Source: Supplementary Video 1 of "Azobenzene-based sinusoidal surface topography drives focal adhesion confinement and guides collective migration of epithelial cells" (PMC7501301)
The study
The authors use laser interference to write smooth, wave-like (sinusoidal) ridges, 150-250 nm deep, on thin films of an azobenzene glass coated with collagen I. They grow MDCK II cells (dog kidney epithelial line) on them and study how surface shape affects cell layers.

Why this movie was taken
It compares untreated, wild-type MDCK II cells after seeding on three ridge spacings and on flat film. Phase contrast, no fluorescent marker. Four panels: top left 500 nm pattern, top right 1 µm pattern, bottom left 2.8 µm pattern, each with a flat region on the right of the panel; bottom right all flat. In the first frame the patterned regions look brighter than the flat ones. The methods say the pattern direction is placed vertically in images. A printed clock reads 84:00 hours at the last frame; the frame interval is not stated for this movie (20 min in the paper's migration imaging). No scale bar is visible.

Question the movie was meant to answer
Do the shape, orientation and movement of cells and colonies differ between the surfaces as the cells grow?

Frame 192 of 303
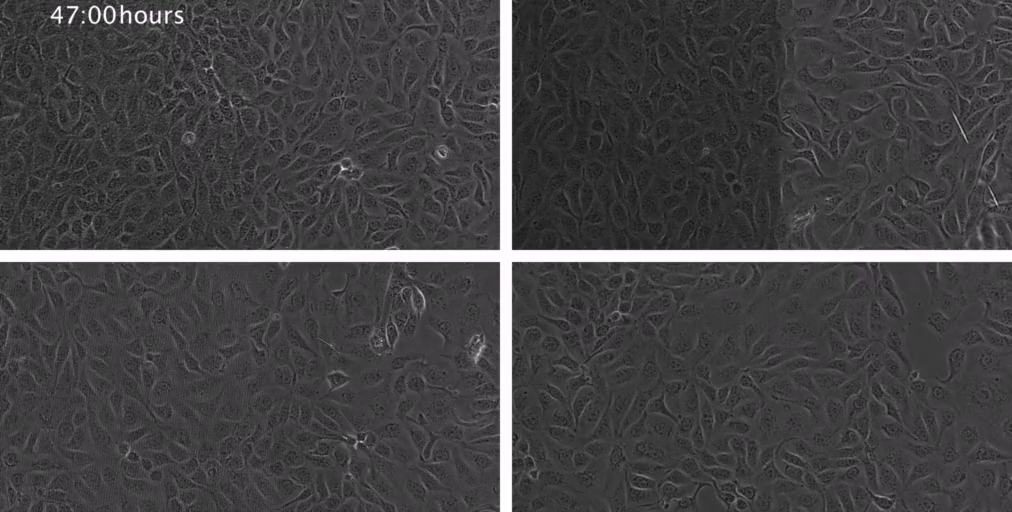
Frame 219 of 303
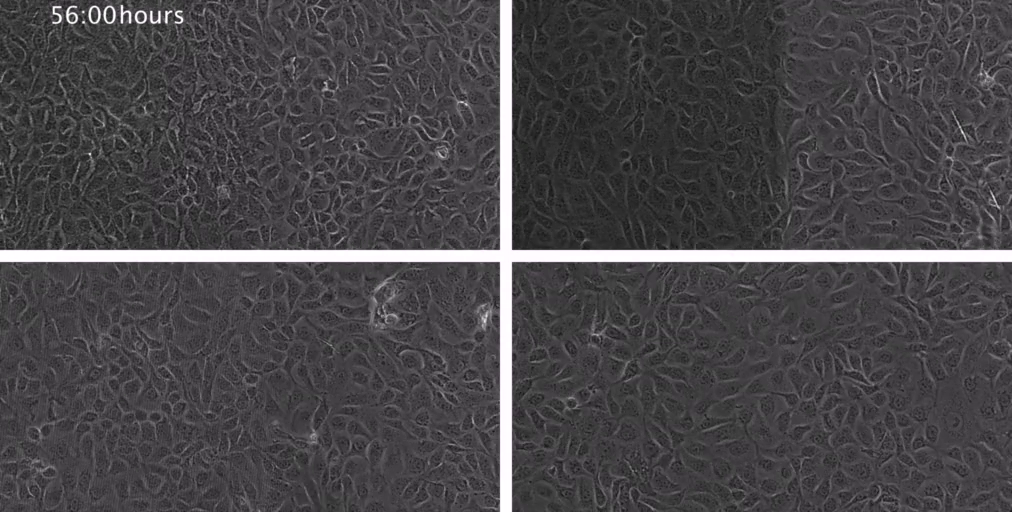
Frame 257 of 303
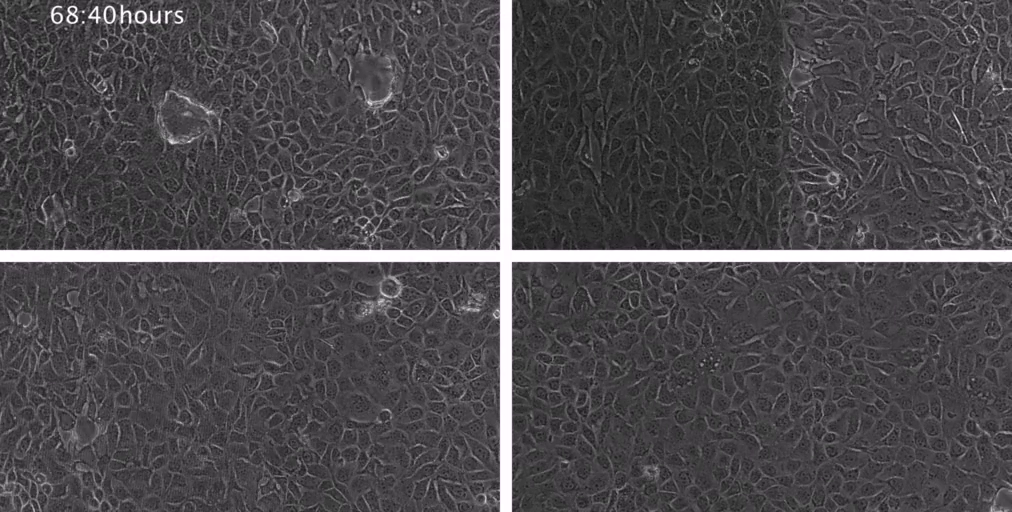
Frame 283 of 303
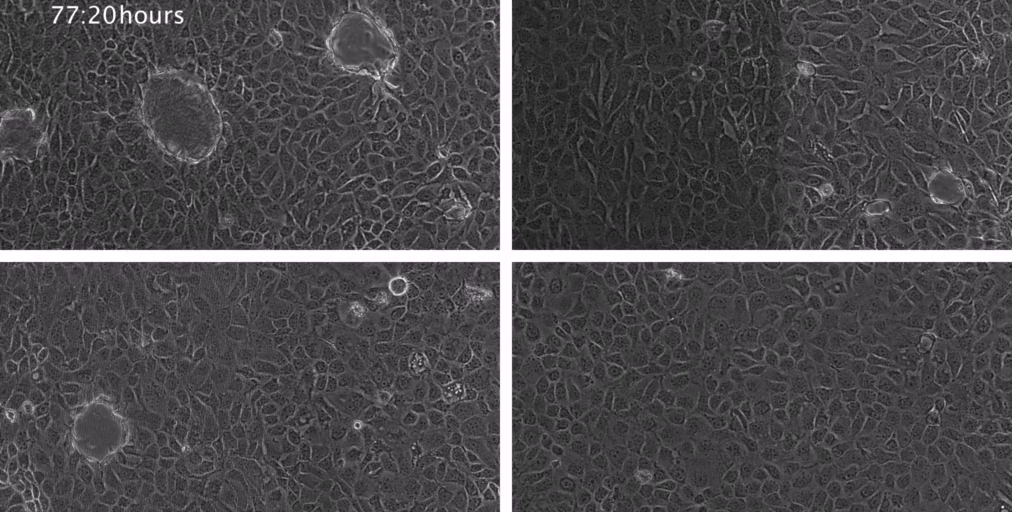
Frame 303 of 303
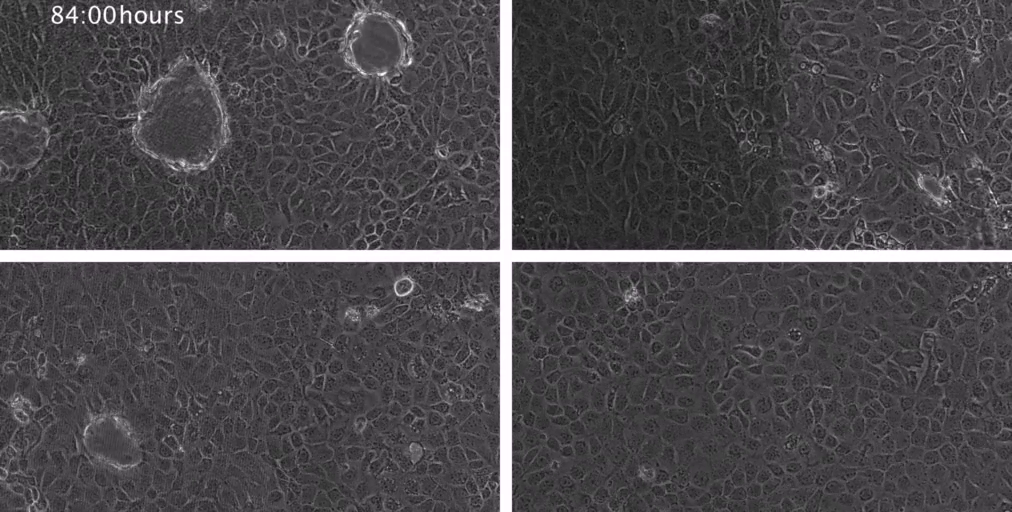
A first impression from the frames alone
Neighbouring domes appear to change in opposite directions, as if sharing fluid or tension. Frames: at 68:40 the dome on flat film is narrow while the one on the ridges is still open; by 69:20 the ridge dome has collapsed to a puckered patch and the flat-film dome is clearly larger. Later the flat-film dome becomes bean-shaped and loses its lower lobe by 74:40 while the ridge dome refills and swells to 77:20. Inference: fluid may leak sideways beneath the sheet between domes, or collapse of one may relax sheet tension and let the other expand. Independent growth with coincident timing is the plain alternative, and after 77:20 the ridge dome grows without a clear change in its neighbour.

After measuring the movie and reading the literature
One fluid blister bursts; its neighbour jumps once
In one movie, sudden shrinkage of a fluid-filled blister was followed by a clear jump in its neighbour in only 1 of 3 cases, and that neighbour was already growing two hours before, so an exchange of fluid or tension between them is not shown.

About 66 hours into the movie, the confluent sheet in the 500 nm panel carries two fluid-filled domes, one on the ridges and one on adjoining flat film, about 190 pixels apart. The reader saw them change in opposite directions and suggested shared fluid or tension. The deciding tests, puncture, dye, height and traction, cannot be run on this movie.

The central event is real. Between 68:40 and 69:00 the ridge dome fell from 1822 to 315 square pixels and became a puckered knot of cells. One frame later the flat-film dome was a third larger, 1801 to 2395.

The timing weakens coupling. The flat-film dome had been growing about 125 square pixels per frame since frame 250 and did not change while the ridge dome emptied. It then exceeded its trend by about 470, spreading into ground bordered by loosened cells before its lower rim retreated, as stepwise peeling would. A texture count finds similar steps without a collapse.

Counting every sudden loss in this pair, 1 of 3 was followed by a clear neighbour step. While the ridge dome refilled about ninefold, the other kept its plateau. When the flat-film dome lost its lower lobe at 73:40-74:40, the ridge dome rose by 341 in the first frame, no more than at other times. Later both grew together (+0.79).

Several measurements go against independence. Areas ran oppositely before the collapse (-0.79), though two slow trends would do that. Frame changes correlate at -0.30 with either dome leading by one frame; without the collapse these become -0.01 and -0.19, the latter at the edge of chance. An earlier ridge-dome collapse, 62:00-62:20, was followed by a small smooth blister at the flat site that puckered as the ridge dome returned, though the patch was already lifted and no texture step followed. Tissue between the domes moved 0.34 pixels toward the flat-film dome after the main collapse, second largest of 77 intervals, but near that frame's noise (0.29) and absent after the earlier collapse. Footprint is also not volume.

I saw no domes in sampled frames of four other movies, so repetition there is untestable. The paper's searched passages do not discuss domes; Fig 2 plots field averages; the images of Fig S4 were not viewed.

Pumping-driven, spontaneously fluctuating MDCK domes are established; fluid exchange between connected lumens exists as theory. Independent dynamics is the best reading for this pair, about 65%, with tension coupling the leading rival. Mechanism is untested.

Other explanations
(1) Tension coupling: collapse leaves slack, nearby tissue relaxes and R peels further. For: one-frame delay, excess step of about 470 px², +0.34 px displacement toward R at 258->259 (2.6 SD, but 2nd of 77 and post hoc). Against: displacement is close to the far-field noise of that frame, cells below moved more, none at the 238 collapse, and 2 of 3 losses had no clear step. About 20%.
(2) Fluid driven sideways under the sheet. For: L shrinks as R grows over 247-257 (r=-0.79), as in exchange between connected lumens (PMC8445475). Against: R footprint unchanged when L emptied; no linking channel; L refilled without draining R. Footprint is not volume: R could have risen at 258 and spread at 259, so not excluded. About 10%.
(3) Shared field-wide cause (medium, pumping state, focus). Explains joint growth after 274, not the opposite steps. About 4%.
(4) Tracing or image artefact: jitter is at most about 2 px and the collapse and jump are visible by eye; about 1%, though it limits the size of R's step.

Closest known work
Nearest opened paper: PMC10329037 (passages): MDCK monolayers delaminate spontaneously into fluid-filled domes by pumping, with spontaneous volume fluctuations. Same cell line and structure; differs in patterned footprints; no neighbour coupling in the passages read. Left as new: only the possible neighbour response, seen clearly once. PMC10690596 (passages): slow swelling and shrinking of untreated domes, citing Latorre 2018 and Ishida-Ishihara 2020 (neither opened). PMC8445475 (passages): theory of connected lumens exchanging fluid, including reversal and collapse; same qualitative idea, but micrometre lumens in embryos, not domes 190 px apart. PMC12238380 (passages): lumen nucleation and fusion, including MDCK cysts; no remote exchange in the passages read. PMC9050750 (abstract only): kidney cells pump fluid apical to basal.

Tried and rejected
Automated trace of R alone: it cut off the lower lobe at later frames and over-traced 255, so R was hand-traced for 250-273, unblinded. First displacement test in whole pixels looked strong (+0.83 px) but shrank to +0.34 px with sub-pixel fitting. Lagged correlation as evidence of coupling: the L-leads signal vanishes without the collapse step, though values near -0.2 remain at lags -1 and +2. Duplicate or jumping frames: none found. The 238 collapse as a clean replication: R's patch predates it and no texture step follows. Not possible here: height, dye, puncture, traction, repeat in another movie.

